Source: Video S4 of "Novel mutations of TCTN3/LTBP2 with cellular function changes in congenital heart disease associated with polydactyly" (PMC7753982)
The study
The authors sequenced the exome of a child with complex congenital heart disease and extra digits, used CRISPR/Cas9 to put single point mutations from that patient, in LTBP2 or TCTN3, separately into human pluripotent stem cells (line WA26), and differentiated wild-type and mutant cells into cardiomyocytes in culture with a commercial kit.

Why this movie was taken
It belongs to a set of videos used to compare contraction of cardiomyocyte cultures of the different genotypes during differentiation. This one is cited for the TCTN3 mutant (c.1268G>A, p.Gly423Glu; clones described as homozygous). Contraction rate was counted on days 9, 11 and 13; the day of this movie is not stated. Single panel, transmitted-light view of what appears to be a dense cell layer; no fluorescent marker is mentioned and no labels, clock or scale bar are visible. Frame interval and scale are not given; about half of the file's frames are duplicates.

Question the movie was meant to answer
Do the TCTN3-mutant cardiomyocytes contract in culture, and if so at what rate, how strongly and over which part of the field?

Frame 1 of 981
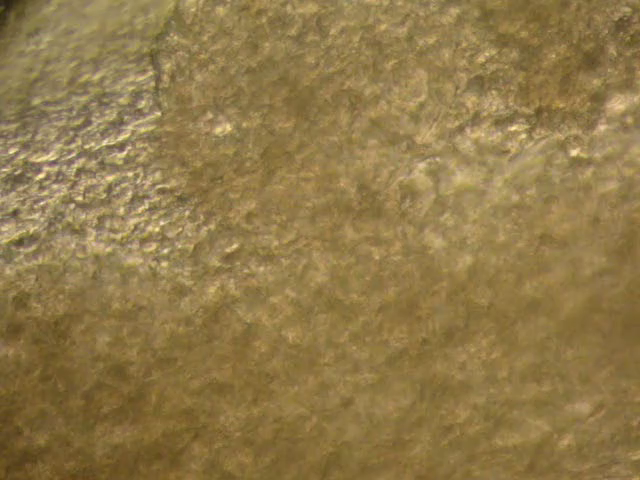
This culture is a dense sheet of TCTN3-mutant human pluripotent stem cells driven toward the cardiac fate, probably a mixture of cardiomyocytes and non-muscle cells. In young stem-cell-derived cardiomyocytes generally, the membrane depolarises spontaneously and calcium enters through L-type channels, triggering further release from the sarcoplasmic reticulum. Calcium binding to troponin C lets myosin pull on actin until calcium is pumped away and the cell relaxes. Gap junctions pass the depolarisation between neighbours, so a connected sheet can beat as one, while non-muscle cells are tugged along passively.

TCTN3 is not part of this contractile machinery. It is known as a protein of the transition zone at the base of the primary cilium, where it supports Hedgehog signalling, so Gly423Glu would more plausibly affect beating through cardiac specification or maturation. The movie tests whether, how fast and how widely these cells contract.

For now, the cells form a nearly continuous layer, apparently several cells thick, that blurs individual outlines and sarcomeres. At one corner, a more transparent region with cobblestone-like relief meets the denser tissue along a sharp edge, probably a thinner area or a fold. One still cannot separate contraction from rest; displacement and recoil of this texture will be the readout.

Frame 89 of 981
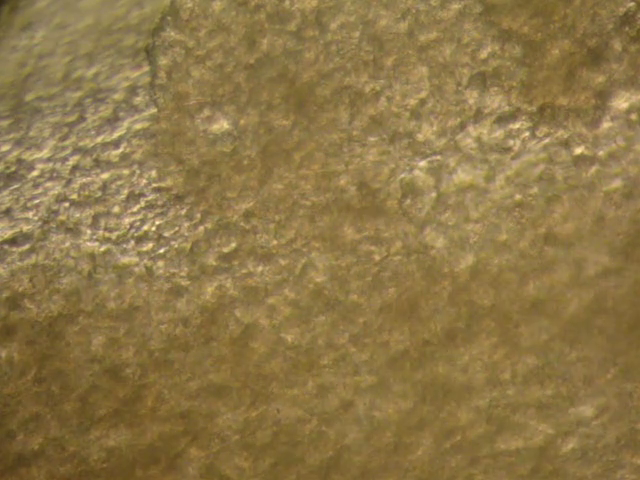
The mutant tissue rests and does not beat in this interval. The dense layer's edge ends up a little further toward the transparent region, but tissue in the diagonally opposite corner moves outward by a similar amount in the other direction, and tissue near the middle hardly moves. Landmarks spread evenly away from the centre, an enlargement of about 2% in both directions, which shortening cells pulling on neighbours would not produce.

The image also darkens slightly, the thinner region loses crispness and the middle of the dense layer gains it. A focal plane sliding from the thinner tissue up into the thicker layer explains all of this, so the slow edge movement should not be read as strain or changing tension.

What would mark a contraction is a sudden, uneven movement followed by spring-back as calcium is cleared. Neither appears yet, so these cells are either between beats or silent, and rate and beating area remain undetermined.

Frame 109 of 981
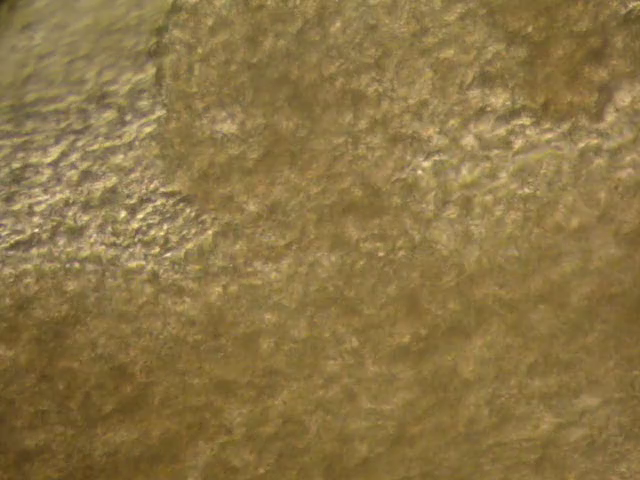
The mutant sheet contracts for the first time. After a long rest, movement begins abruptly near frame 100, and it begins on the thinner side: the dense layer's edge and the tissue behind it are pulled outward by about 1% of the field width until about frame 103, while part of the thinner region is compressed. The thinner tissue, or cells just beyond the field, therefore probably shorten first and drag the dense layer toward them.

The direction then reverses. By frame 109 the edge has swung inward past its starting point, the whole lower field, including the corner opposite the thinner region, has moved up toward the middle, and tissue around the dark clump has been drawn toward the clump. The middle of the layer loses area while the smoothest part of the thinner corner is stretched. Such uneven convergence fits cells shortening within a connected sheet, not the dish sliding.

The abrupt onset suits a calcium-triggered twitch, though no calcium signal is recorded. Surface detail blurs a little in the middle, probably because shortening tissue thickens or tilts. Recoil has not yet appeared, so a complete beat and its rate remain unproven.

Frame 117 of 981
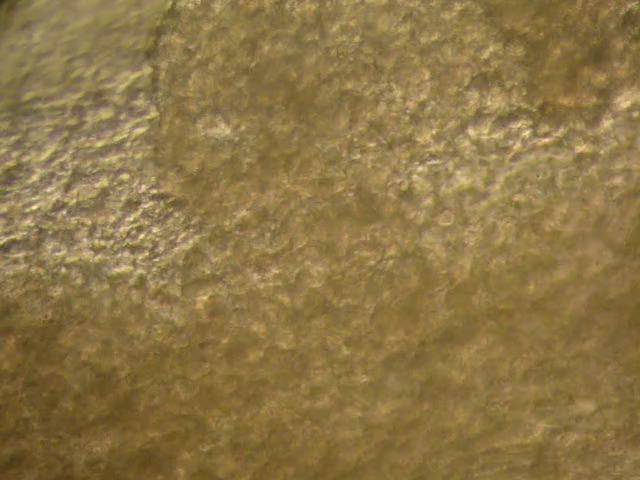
The mutant sheet now starts to relax, supplying the recoil that was missing, but not everywhere at once. The dense layer's edge stays near its contracted position until about frame 113, then slides back out toward the thinner region. The lower field drops back too, and its part beneath the thinner region swings outward past its resting place. The upper middle of the layer, by contrast, is still drawn toward the lower field and reaches its greatest displacement only around frames 113–117. Tissue around the dark clump moves least.

This unevenness shows that some cells release while others still pull, or are pulled. Earlier work describes such multiphasic motion in stem-cell-derived cardiomyocyte monolayers on rigid plastic, even where action potentials across the sheet are the same (PMC9299844), so the stagger need not mean slow conduction.

Surface detail in the middle begins to sharpen again, as expected if tissue that thickened during shortening flattens. In cardiomyocytes generally, SERCA and the sodium–calcium exchanger clear calcium, cross-bridges detach, and titin, matrix and neighbours restore length; that probably happens here. One contraction–relaxation cycle is now likely. Rate still needs a second beat and a known frame interval.

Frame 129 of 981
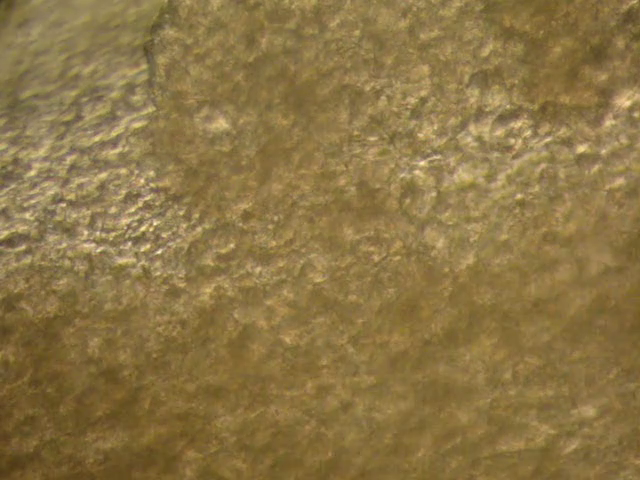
The mutant sheet completes its relaxation and reaches rest by about frame 127. The middle and upper part of the dense layer now make their main return, about 1% of the field width, and the edge and neighbouring ridges follow. The tissue that had swung outward beneath the thinner region comes back, and the lower corner opposite the thinner region finishes dropping into place. The dark clump scarcely moves.

Motion that dies away quickly after the last region lets go suggests that the tissue relaxes fully between beats rather than staying in sustained contraction, although tension was not measured. From first movement to rest, the cycle takes about 28 frames, with the slow end probably set by matrix and neighbouring cells resisting the return.

The free border sharpens and fine creases and rounded outlines emerge in the middle, so the surface is probably flattening back toward its resting height.

No second contraction begins here. In spontaneously beating cardiomyocytes, the membrane would now be drifting toward its next threshold, but that is invisible here and rate remains unknown.

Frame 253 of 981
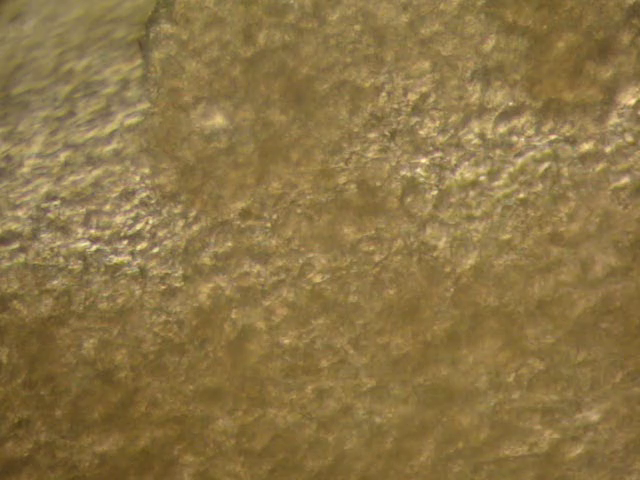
The mutant sheet stays in a long rest, with no second contraction. The dense layer's edge drifts toward the thinner region, but tissue on the opposite side drifts the other way and the middle stays put. The whole view enlarges evenly by about 2% until roughly frame 240 and then begins to shrink again. A slowly moving focal plane produces that pattern, so it says nothing about tissue lengthening or matrix yielding after the beat.

The relief of the thinner region softens while the middle of the dense layer becomes crisper, which fits focus moving into the thicker tissue. Slow changes in sharpness between beats are therefore not a sign of changing cell height.

The quiet phase already lasts several times longer than the visible twitch, so this culture makes brief beats separated by long rests. Slow pacemaker depolarisation could set that spacing, but sparse beating cannot be blamed on TCTN3 without a wild-type comparison and a known frame interval.

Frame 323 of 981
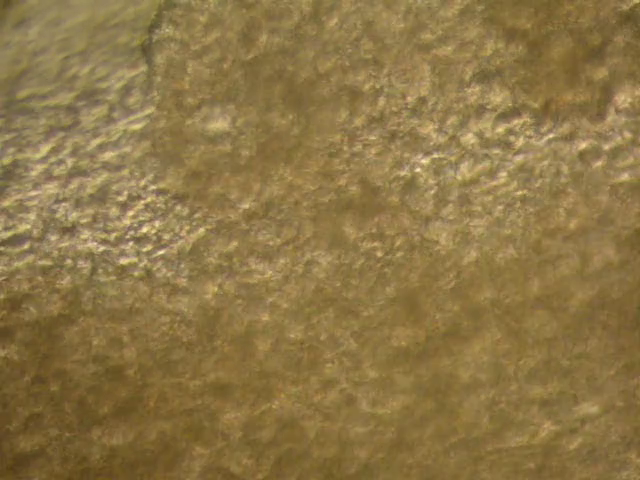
The mutant sheet contracts a second time, so the first twitch was part of repeated beating. The tissue rests until about frame 317, apart from a slow, even shrinking of the view that comes from focus. By frame 319 the dense layer's edge and the thinner tissue are pulled outward, just as in the first beat; by frame 323 they have swung back inward past their starting point. The lower field, including the corner opposite the thinner region, has meanwhile begun moving up toward the middle. The same outward pull followed by inward convergence suggests that the same connected cardiomyocytes have been re-excited, probably by a spontaneous pacemaker depolarisation spread through gap junctions.

Surface creases and rounded outlines in the middle begin to blur, consistent with shortening tissue thickening or tilting.

The two onsets lie about 218 frames apart, a first estimate of one beat interval. Without a frame interval it cannot become beats per minute, and two beats do not establish regularity.

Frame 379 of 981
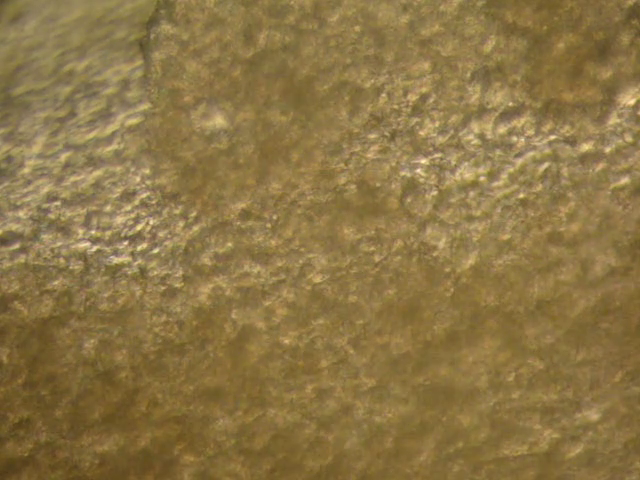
The mutant sheet completes its second beat. Shortening peaks at about frame 327, with the dense layer's edge drawn inward and the lower field drawn up, and release then runs unevenly through the tissue. The edge, thinner ridges and lower field turn back first, while the upper middle of the layer stays pulled toward the lower field until about frame 333. Most of the return is over by frame 343 and the sheet is at rest by about frame 351. The corner opposite the thinner region returns as far as the edge does, so the whole visible sheet takes part. Creases and rounded outlines come back into focus in the middle.

The same order of outward pull, convergence and staggered release in both beats suggests that the same cells act each time against a surround that stores elastic energy. Calcium removal and cross-bridge detachment probably set the fast phase.

From then on the sheet barely moves and no third beat begins, which again fits brief twitches separated by long rests. How much of the moving tissue contracts actively remains unresolved.

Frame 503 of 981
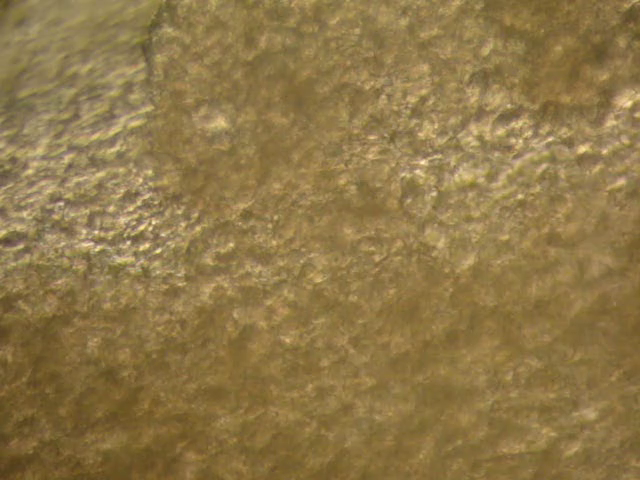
The mutant sheet rests through this whole interval and no third contraction begins. The edge and neighbouring ridges drift outward until about frame 410 and then slowly back, while tissue on the opposite side does the reverse. This even swelling and shrinking of the view, about 1–2%, is slow and smooth and has none of the abrupt outward pull that opened the first two beats, so it reflects the focal plane moving rather than cells shortening. The thinner region's relief also becomes crisper again late in the interval, as focus returns toward it.

No local aftercontraction or extra twitch is visible. At frame 503 about 185 frames have passed since the second onset, still short of the 218 frames between the first two beats, so continued rest is expected if pacing is regular. In spontaneously beating cardiomyocytes the membrane would be drifting toward threshold during such a pause, but nothing in this unlabelled movie reports it.

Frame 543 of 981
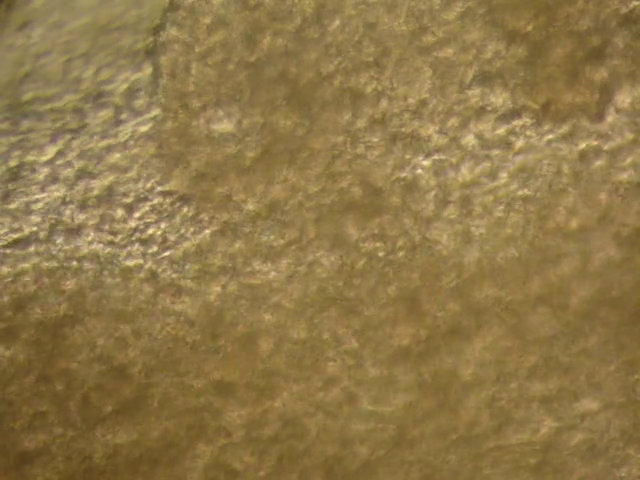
The mutant sheet fires its third beat. The tissue rests until about frame 535; by frame 539 the dense layer's edge and the thinner tissue have been pulled outward by about 1% of the field width, and by frame 543 they have swung inward well past their starting point. The lower field, including the corner opposite the thinner region, moves up toward the middle, and tissue around the dark clump is drawn toward it. The rounded outlines in the middle blur as before. The same sequence three times supports repeated activation of one coupled group of cardiomyocytes, with the earliest visible shortening again on the thinner side.

The second interval is about 218 frames, the same as the first within the two-frame timing limit. Pacing so far looks regular, as expected if a stable pacemaker group reaches threshold at similar times and gap junctions spread its depolarisation, though neither is visible. Recoil has not yet appeared.

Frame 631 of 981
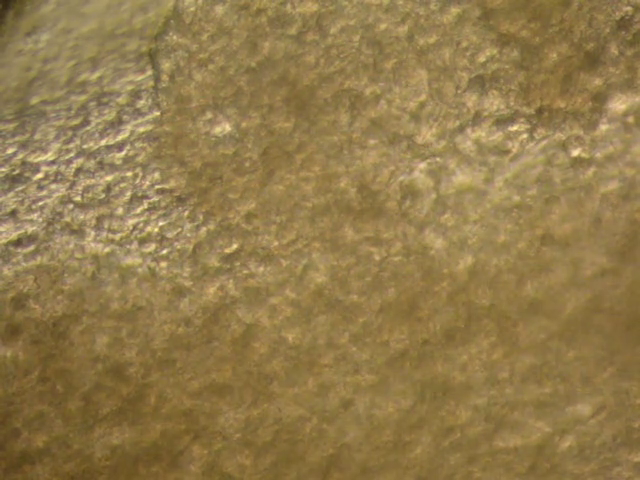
The mutant sheet finishes its third contraction and relaxes. Shortening peaks near frames 545–547, the lower field and edge then turn back, and the upper middle of the layer releases last, from about frame 551. Most of the recoil is over by about frame 561, the tissue around the dark clump settles back, and rounded outlines and creases reappear. No fourth beat begins.

After about frame 570 the tissue itself holds still. The view shrinks slowly and evenly and the thinner region's relief sharpens, both signs of focus moving back toward that thinner tissue rather than of tissue settling.

The visible cycle, from first movement to rest, takes about 28 frames against a beat interval near 218, so this tissue spends almost nine-tenths of each cycle at rest. Such quick unloading suggests that calcium clearance and cross-bridge detachment are working well enough to prevent lingering contraction, although neither was measured. If pacing stays regular, the next beat should begin near frame 755.

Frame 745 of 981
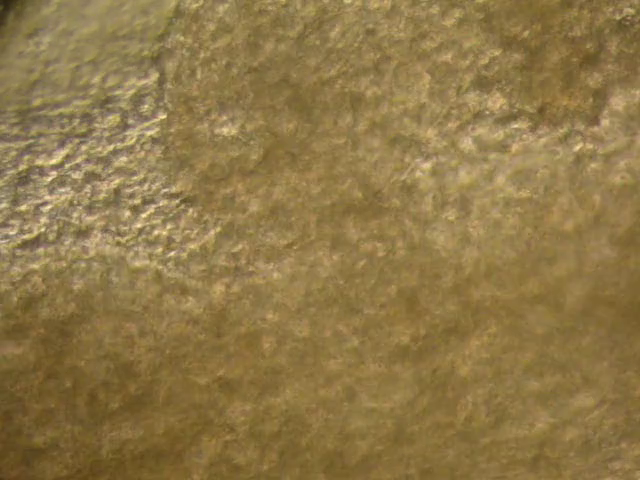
The mutant sheet fires a fourth beat after another long rest. The tissue rests through about frame 736, while a slow even change in the size and sharpness of the view marks only focus. By about frame 740 the dense layer's edge and thinner tissue have been pulled outward, and by frame 745 they have swung inward, drawing out and realigning the neighbouring ridges. The lower field and the corner opposite the thinner region have moved up toward the middle, and tissue around the dark clump has been drawn toward it. The rounded outlines and creases blur again. This repeats the earlier sequence, so the same coupled cardiomyocytes have probably been re-excited.

The third interval is about 202 frames, some 7% shorter than the first two at 218, so pacing varies slightly. Small variation of this kind is common in immature cardiomyocytes, where changes in pacemaker current or spontaneous calcium release shift the time to threshold; the movie cannot say which acts here, nor implicate TCTN3. Contraction recurs with similar reach, but recoil from this beat is not yet visible.

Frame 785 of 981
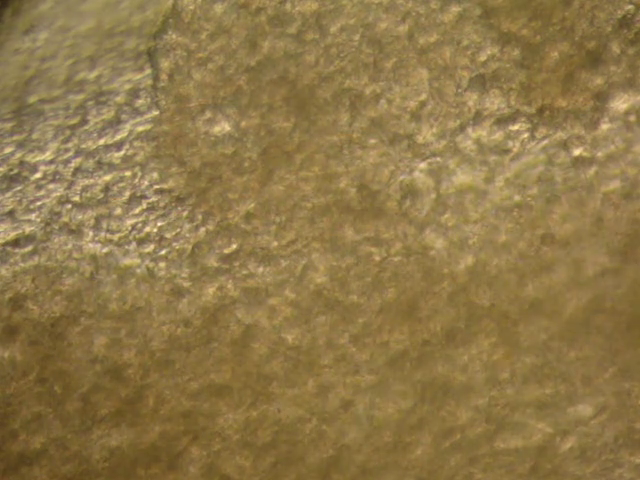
The mutant sheet relaxes from its fourth beat, completing another contraction–relaxation cycle. Shortening is greatest near frames 747–749. The lower field beneath the thinner region turns back first, while the upper middle of the layer goes on moving toward the lower field until about frame 753. By about frame 765 the edge, its ridges, the middle of the layer and the opposite corner have all returned, and the sheet rests.

Release is thus spread over roughly ten frames across the field, in the same order as before. Differences in local strength, attachment or calcium clearance could all cause this, and cells that let go early may be pulled by neighbours still shortened. It cannot be read as calcium falling in step everywhere. The rounded outlines and creases re-emerge as the surface probably flattens.

The somewhat shorter rest before this beat did not visibly slow or truncate its relaxation. The small outward edge movement after frame 765 is mostly an even enlargement of the view. No extra twitch follows in these 20 frames, although weak local ones could be missed. With intervals of 202–218 frames so far, a fifth beat would begin between about frames 940 and 957.

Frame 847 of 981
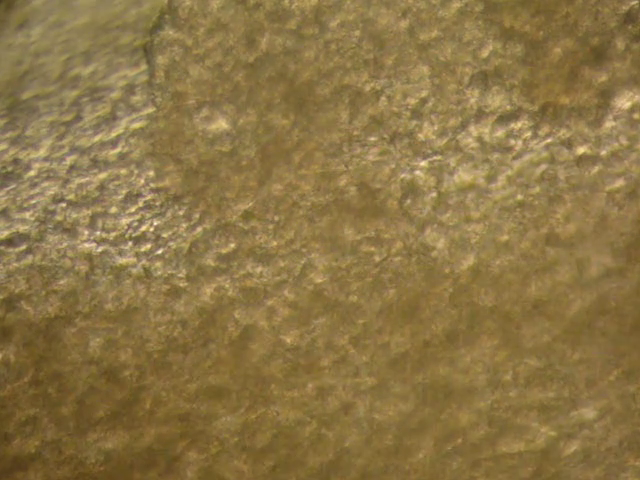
The mutant sheet stays at rest after its fourth beat, with no aftercontraction and no early fifth beat. The dense layer's edge and the bright patch just inside it drift toward the thinner region, but tissue in the opposite corner drifts the other way at a similar rate and the middle stays put. The whole view enlarges evenly by about 1.7%, dims slightly, and its sharpest plane passes from the thinner region into the dense layer. That is a moving focal plane, with a brief faster step near frames 840–845, and not tissue lengthening or weak pulling by cells beyond the edge.

Resting cells that hold their relative positions between beats show that this tissue returns to a stable length once cross-bridges detach. About 110 frames after the last onset, continued quiet fits the established long rest. Membrane pacemaking during this rest remains invisible here.

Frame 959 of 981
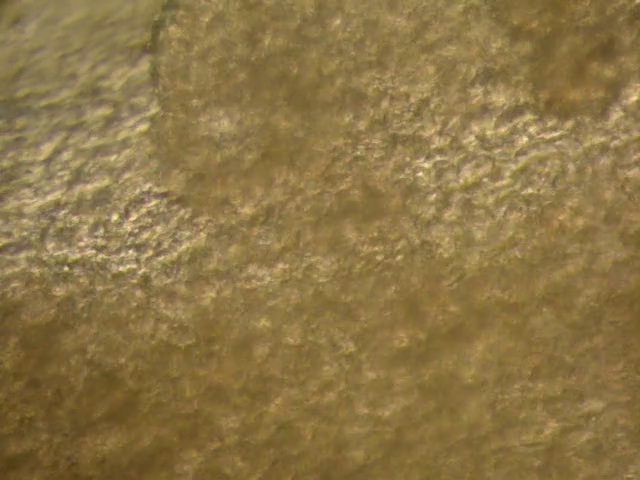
The mutant sheet fires a fifth beat, inside the predicted window. The tissue rests through about frame 945. It is pulled outward toward the thinner region by about frame 949, then swings inward, with shortening greatest near frame 957. By frame 959 the dense layer's edge is drawn in, dragging and realigning the ridges of thinner tissue, the corner opposite the thinner region is displaced up toward the middle, and tissue around the dark clump is drawn toward it. The rounded outlines and the bright patch inside the edge blur again, probably because the shortening tissue thickens or tilts.

This interval is about 210 frames. The four are roughly 218, 218, 202 and 210, averaging 212, so pacing is fairly steady with variation of a few per cent. The five beats move the tissue in nearly the same pattern and by nearly the same amount, about 1% of the field width on average. The same coupled cardiomyocytes are thus probably recruited each time, without obvious fatigue; where excitation starts cannot be seen.

TCTN3-mutant cells therefore contract repeatedly and visibly here, but beats per minute, force, active area and any mutation effect need calibration and wild-type comparison. Recoil has barely begun.

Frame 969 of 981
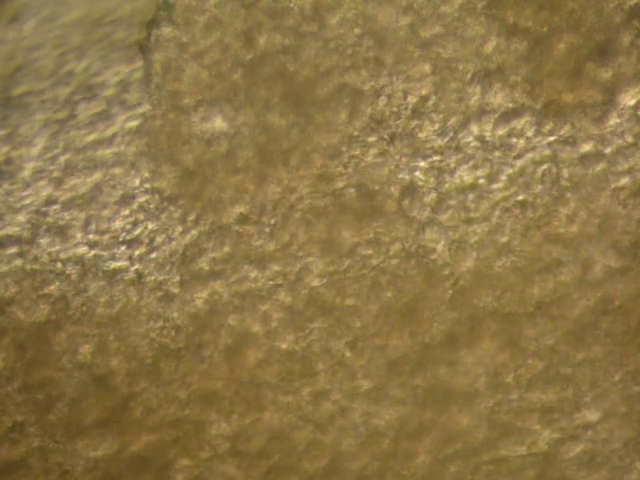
The mutant sheet relaxes from its fifth beat and completes another contraction–relaxation cycle. The edge is still drawn in at about frame 961 but already turning back, and by about frame 967 it and its attached ridges have slid back toward the thinner region. The lower field and the corner opposite the thinner region return by a similar distance. The upper middle of the layer lags, still completing its return at frame 969. Creases and rounded outlines re-emerge in the middle of the layer, again suggesting that the surface flattens as it unloads. Calcium clearance and cross-bridge detachment probably release the cells, while stretched matrix and neighbours pull them back.

The fast return movement gives a sharp marker in every beat, falling near frames 115, 333, 551, 753 and 963. Its spacing of 218, 218, 202 and 210 frames matches the spacing of the onsets, so the few-per-cent variation lies in the rest between beats. The twitch itself takes the same time on each occasion, with no visible slowing of relaxation.

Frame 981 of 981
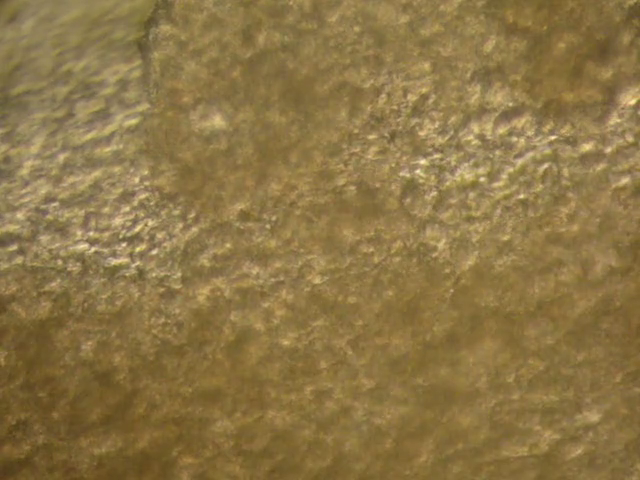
The mutant sheet finishes relaxing from its fifth beat. The last tissue to come back is the middle of the dense layer and the lower field beneath the thinner region, which cover a few tenths of one per cent of the field width until about frame 975; after that the sheet is still. The edge and the bright patch inside it shift very slightly toward the thinner region as part of this tail, while the dark clump holds almost still. No aftercontraction is visible in these last frames, though the recording ends too early to show the whole rest.

Across the movie, these TCTN3-mutant cardiomyocytes contract five times, about 212 file frames apart, and relax after each beat. That is functional evidence that excitation, contraction and relaxation work together in this culture. The repeated motion would fit one pacemaker, but its origin and spread cannot be seen. Beats per minute, force and actively contracting area remain unmeasured, and any effect of Gly423Glu needs the wild-type comparison.

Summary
This TCTN3-mutant culture behaves as a mechanically connected sheet that contracts in brief twitches separated by long rests. Five beats are visible, starting near frames 100, 318, 536, 738 and 946, at intervals of about 218, 218, 202 and 210 file frames. Each follows the same order. First the dense layer's edge and the thinner tissue are pulled outward for about four frames. Then the edge swings inward and the whole lower field moves up toward the middle, with the greatest shortening about 10–12 frames after onset. Tissue around the dark clump is drawn toward it. Release is staggered, with the upper middle of the layer last, and the sheet is at rest about 28 frames after onset, so it rests for almost nine-tenths of each cycle.

In cardiomyocytes generally, spontaneous depolarisation admits calcium, calcium lets myosin pull on actin, and gap junctions spread excitation. Calcium removal then lets titin, matrix and neighbours restore length. That sequence probably operates here, but neither voltage nor calcium was recorded. TCTN3 normally acts at the base of the primary cilium and its loss in mice reduces Hedgehog target expression (PMC5938703), so any effect on beating would more likely come through cardiac specification or maturation.

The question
The movie answers partly. These mutant cells clearly contract: shortening and recoil show around frames 100–127, 318–345, 536–563, 738–765 and 946–975. The rate is one beat per 212 file frames on average, fairly regular, but cannot be given per minute because the frame interval is unknown. Strength is visible only as displacement: about 1% of the field width on average and nearly 2% where it is largest, almost equal in all five beats. Movement spans the whole field, including the lower corner opposite the thinner region; the upper middle and the area around the dark clump move least. Actively contracting cells cannot be separated from dragged ones. Between beats the view slowly enlarges and shrinks by up to about 5% as focus moves, so shifts in resting position do not report tension. Without wild-type cells, no effect of Gly423Glu can be inferred.

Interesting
First, every beat opens with an outward pull toward the thinner region, part of which is compressed while the dense edge is dragged toward it; only later is its smoothest corner stretched. The thinner tissue, or cells just beyond the field, may therefore shorten first and is not simply a passive load. Confidence is moderate for the sequence and low for which cells drive it. Calcium imaging over a wider field, then troponin T staining, would test it.

Second, contraction and release are staggered across the sheet in the same order each time. In other stem-cell-derived cardiomyocyte monolayers on rigid plastic, motion is multiphasic even when action potentials are the same across the area, and becomes a simple twitch when the sheet is detached (PMC9299844). Local differences in strength or attachment could thus explain this as well as slow conduction. Confidence is high for the stagger and low for its cause. Voltage mapping, and filming the same culture on a soft gel, would separate them.

Third, the interval varies by a few per cent while twitch duration and displacement hardly change. This suggests that the time to threshold varies more than the contractile response does. Confidence is low with four intervals; a longer recording with calcium imaging would test it.

